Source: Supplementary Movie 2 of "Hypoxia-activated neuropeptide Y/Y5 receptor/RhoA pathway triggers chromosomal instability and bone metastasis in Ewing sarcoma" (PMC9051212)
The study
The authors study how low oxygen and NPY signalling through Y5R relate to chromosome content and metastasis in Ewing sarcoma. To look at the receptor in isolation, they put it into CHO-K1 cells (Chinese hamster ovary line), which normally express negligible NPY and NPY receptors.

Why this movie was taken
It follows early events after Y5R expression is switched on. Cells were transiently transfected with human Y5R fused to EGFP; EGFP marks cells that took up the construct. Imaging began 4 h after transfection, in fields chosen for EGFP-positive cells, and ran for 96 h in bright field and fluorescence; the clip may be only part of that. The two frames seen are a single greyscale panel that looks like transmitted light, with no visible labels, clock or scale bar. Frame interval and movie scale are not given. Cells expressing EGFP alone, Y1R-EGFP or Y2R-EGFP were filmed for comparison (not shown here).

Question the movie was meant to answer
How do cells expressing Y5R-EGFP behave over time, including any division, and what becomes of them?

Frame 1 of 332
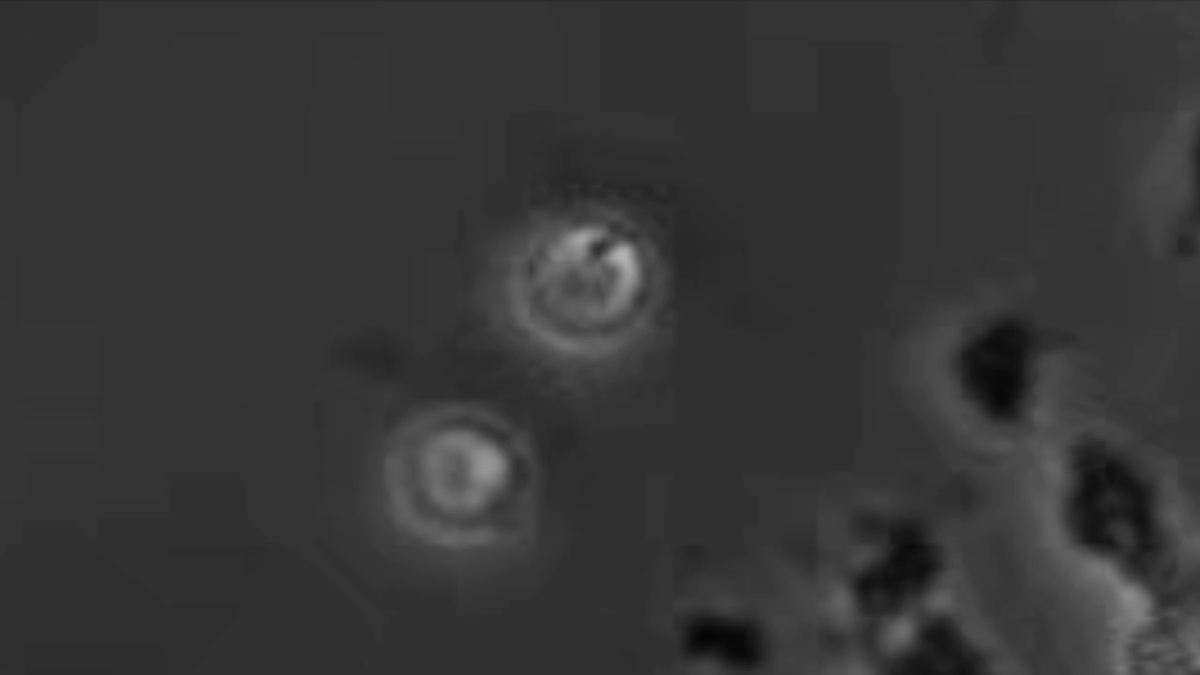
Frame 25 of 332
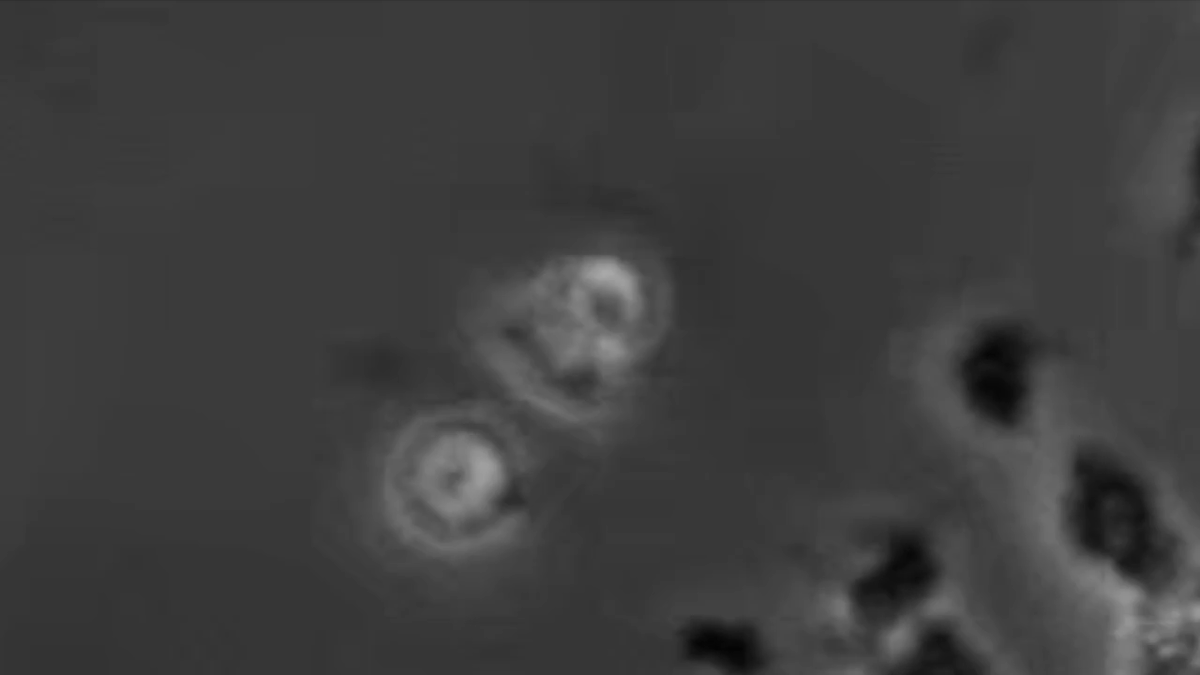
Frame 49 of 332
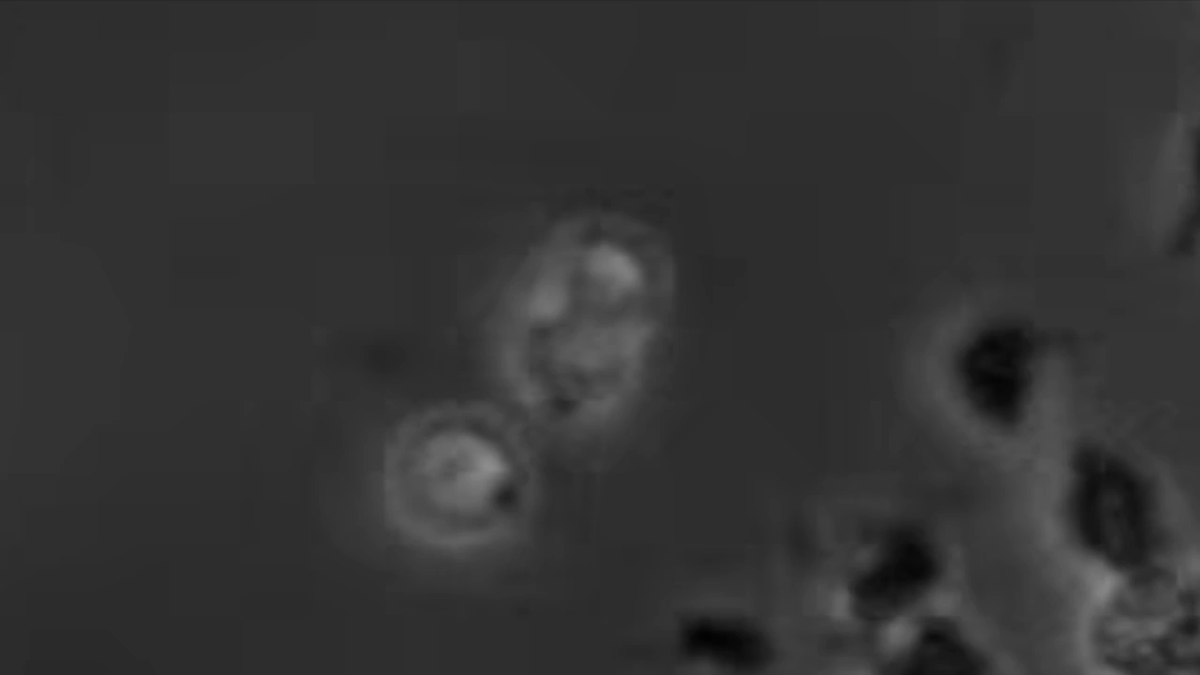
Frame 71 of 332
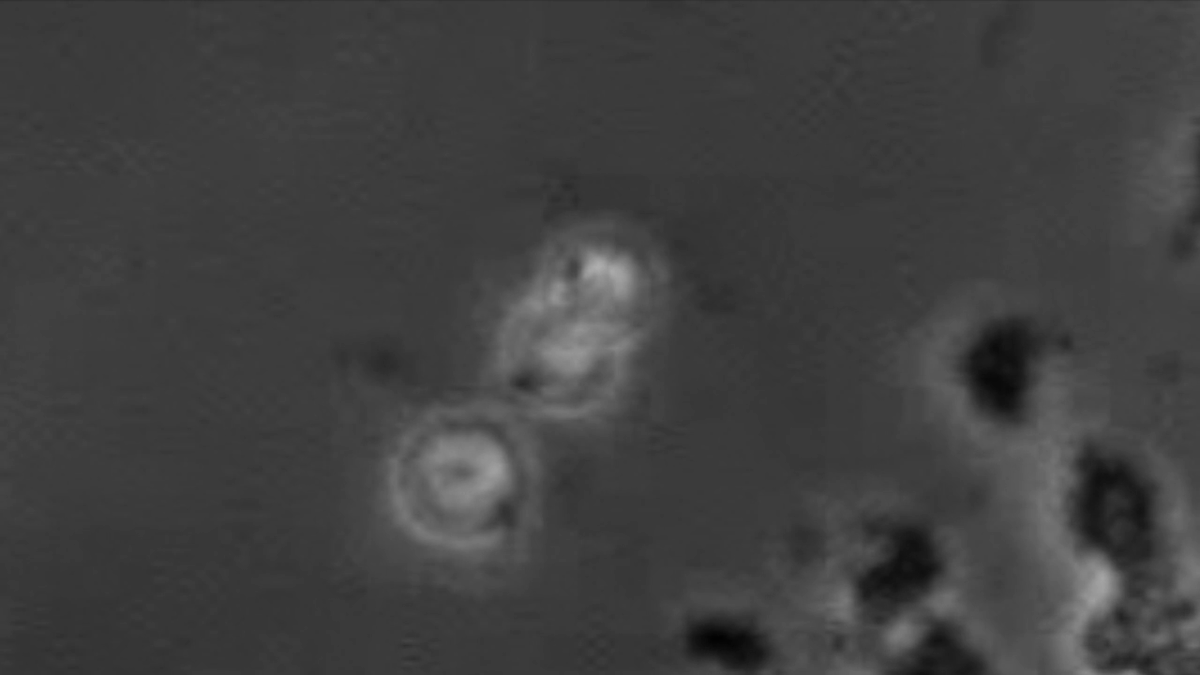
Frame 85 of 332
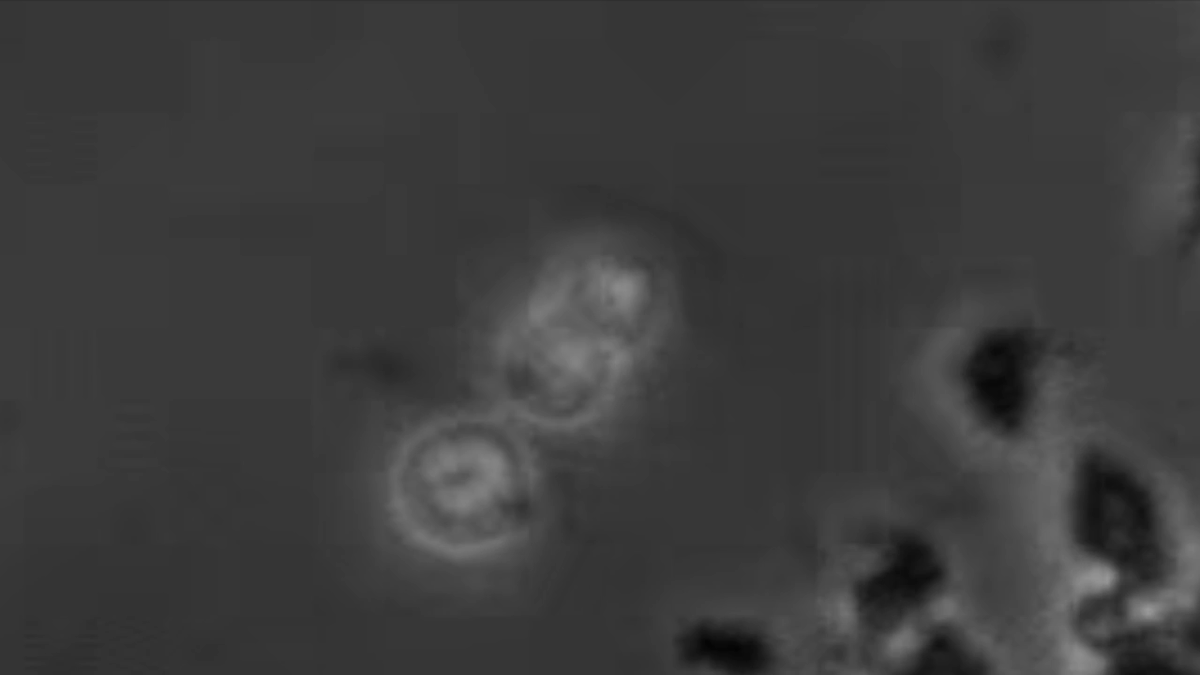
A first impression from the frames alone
The starting 'single' upper cell could already have been a doublet seen end-on. Seen: at frames 289-299 the upper body has one nearly circular outline of about the same size as the upper cell at frame 1, with a dark patch beside a bright mass in both. Frames 301-311 and 331 then show two compartments. Inference: a doublet in this preparation can pass for one round cell, so the change at frames 13-37 may be a pair tipping over rather than a cell dividing. By eye, the two later lobes together cover clearly more area than the starting cell. A sphere split into two equal spheres at constant volume should gain only about a quarter in projected area. Defocus halos inflate these outlines, so this is suggestive only. It bears directly on whether the movie shows any cytokinesis.

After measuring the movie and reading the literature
Opening cell probably single; later "fusion" is doubtful
In the one cell filmed, size measurements cannot exclude that it began as two joined cells seen end-on, but a figure panel that seems to precede the clip shows a single flattened cell, so it probably did divide, and the later stage the paper calls "fusion" may instead be the joined pair turning.

When a rounded animal cell splits but its daughters stay attached, the pair is a dumbbell, and seen along its long axis it can look like one cell. The first reader asked whether the "single" upper cell opening this movie was such a dumbbell. This concerns one cell in one movie, and the tests that would decide it (membrane and DNA labels, z-stacks) cannot be run on a single grey channel.

The test that could be run, size, leans towards the reader. Each later lobe is about as wide as the opening cell. The doublet is about 215 pixels long, nearer the 206-211 expected of a tipped pair than the 168-172 of one cell halving. Area rises 1.88-fold between images 2 and 4. These numbers rest on a crude halo correction and scattered fits. Mitotic cells also lose about 30% of their volume and regain it before separating (PMC2198941), which explains part of the gain but not all of the higher estimates.

The visual comparison is half right. The clip has only 28 distinct images. The late compact body matches the opening cell in area (20,327 against 21,238 pixels), but image 25 has an aspect ratio of 1.27. Images 23 to 27 still show overlapping outlines or an interface; images 1 and 2 show neither.

The source paper tips the balance. Fig. 5d has a "time 0" image absent from the movie: one flattened, polygonal cell without a septum, standing where the opening cell stands (234 against 235 pixels from its neighbour). Matching panels by eye suggests 30 minutes per image and puts time 0 just before the clip, although the 16 h label does not fit that step. A flattened cell that rounds, becomes irregular and later shows a septum is an ordinary division. I put a single starting cell at about 80%.

The reader's principle matters more at the end. Fig. 5d calls image 24 "fusion of 2 attached cells" and the last image "second cytokinesis". In this one cell the apparent axis swings to 61 and 81 degrees and returns, with an interface visible throughout, so an unfused pair may simply be turning. Some measurements do not help: the axis is unreliable in the roundest images, and the area drop to 0.75 is also what fusion would give. Movie 3 does not add support, because its "fused" body (35.8 pixels) is narrower than the larger daughter (42.2). I put rotation at about one in two.

Out-of-plane division is known (PMC7758162). What is new is only this possible re-reading of one sequence. The cause, and any role of Y5R, is untested; delayed separation and the chromosome counts are unaffected.

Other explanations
Rival A: opening body is an end-on doublet that tips at images 2-4; about 14%. For: size match, lobe width and doublet length; 1.88-fold area jump. Against: single flattened cell at time 0; irregular transition. If the time-0 panel is really one step before image 1, a whole division would have to fit in about 30 min.
Rival B: binucleate or dying, blebbing cell whose lobes are not ordinary daughters; about 6%. For: dark specks, irregular lobes in images 3-9, later death in Fig. 5d. Against: straight septum lasting many images. No DNA label exists.
Rival C: focus or compression alone. Against: the lower cell's dark ring is stable while the upper body changes. It does inflate all sizes.
LATE compact stage (images 23-27, 1 of 1 cell): unfused pair rotating about 55%; genuine fusion then a second furrow (paper) about 30%; partial regression about 15%. For rotation: outlines and interface persist; the mask axis reads -24, 1, -22, 61, 81, -20 degrees over images 22-27 at one threshold and -27, -10, 37, 69, 78, -24 at the other. Against or neutral: angles near aspect ratio 1.1 are unreliable; a dark shadow and low solidity (0.92, 0.88) distort the masks of images 25-26; area falls to 0.75 of image 20 (20,327/27,134), close to the 0.79 expected for two spheres merging, so area does not separate rotation from fusion; an interface could also be a regressing furrow.
MOVIE 3 "fusion" body: half-maximum diameter 35.8 px, between its two daughters (42.2 and 32.7). A stacked pair should be at least as wide as the larger daughter, so this counts against stacking; the body also stays compact for 4 images (6-9). Half the mother's area (1,006 against 2,108) also counts against a full-size fused cell. Peak brightness rises 50 to 89 and summed signal 110,000 to 120,000, but display scaling may vary. Undecided.

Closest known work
PMC9051212 (source, opened): same cell and event; reads the compact late stage as fusion and the final two-lobed stage as second cytokinesis.
PMC7758162 (opened), nearest known principle: in HEK cells lacking IP3 receptors the metaphase plate rotates and cells divide out of plane, one daughter leaving the substrate. Same: daughters can lie along the viewing axis. Differs: spindle orientation, not an attached pair mistaken for one cell; no Y5R.
PMC2198941 (opened): BSC1 cells lose about 30% volume by metaphase and recover it before abscission; explains part of the size gain.
PMC3248423 (not opened; abstract opening only): spindle orientation under shear, related by topic.
What is left as new: only the suggestion that one published "fusion" sequence may be a rotating pair. Searches 19, 20, 21, 29, 30 and 35 returned nothing applying this to these data; they match titles and abstracts only.

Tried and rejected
First radial and circle fits used wrong centres (sheet header offset) and were discarded; first whole-field masks merged the two cells. Area gain alone is not a test: halo and mitotic volume recovery both raise the expected gain. Lower-lobe fits were mostly poor. Movie 3's neighbour cell could not serve as an intensity reference because background dominated. Image 28 was not used for volume: focus and cell state both change (lobe radii about 25-29 px from a check areas). An earlier version of this report read Movie 3 as support for stacking; on checking, the body is narrower than the larger daughter, so that support was withdrawn.

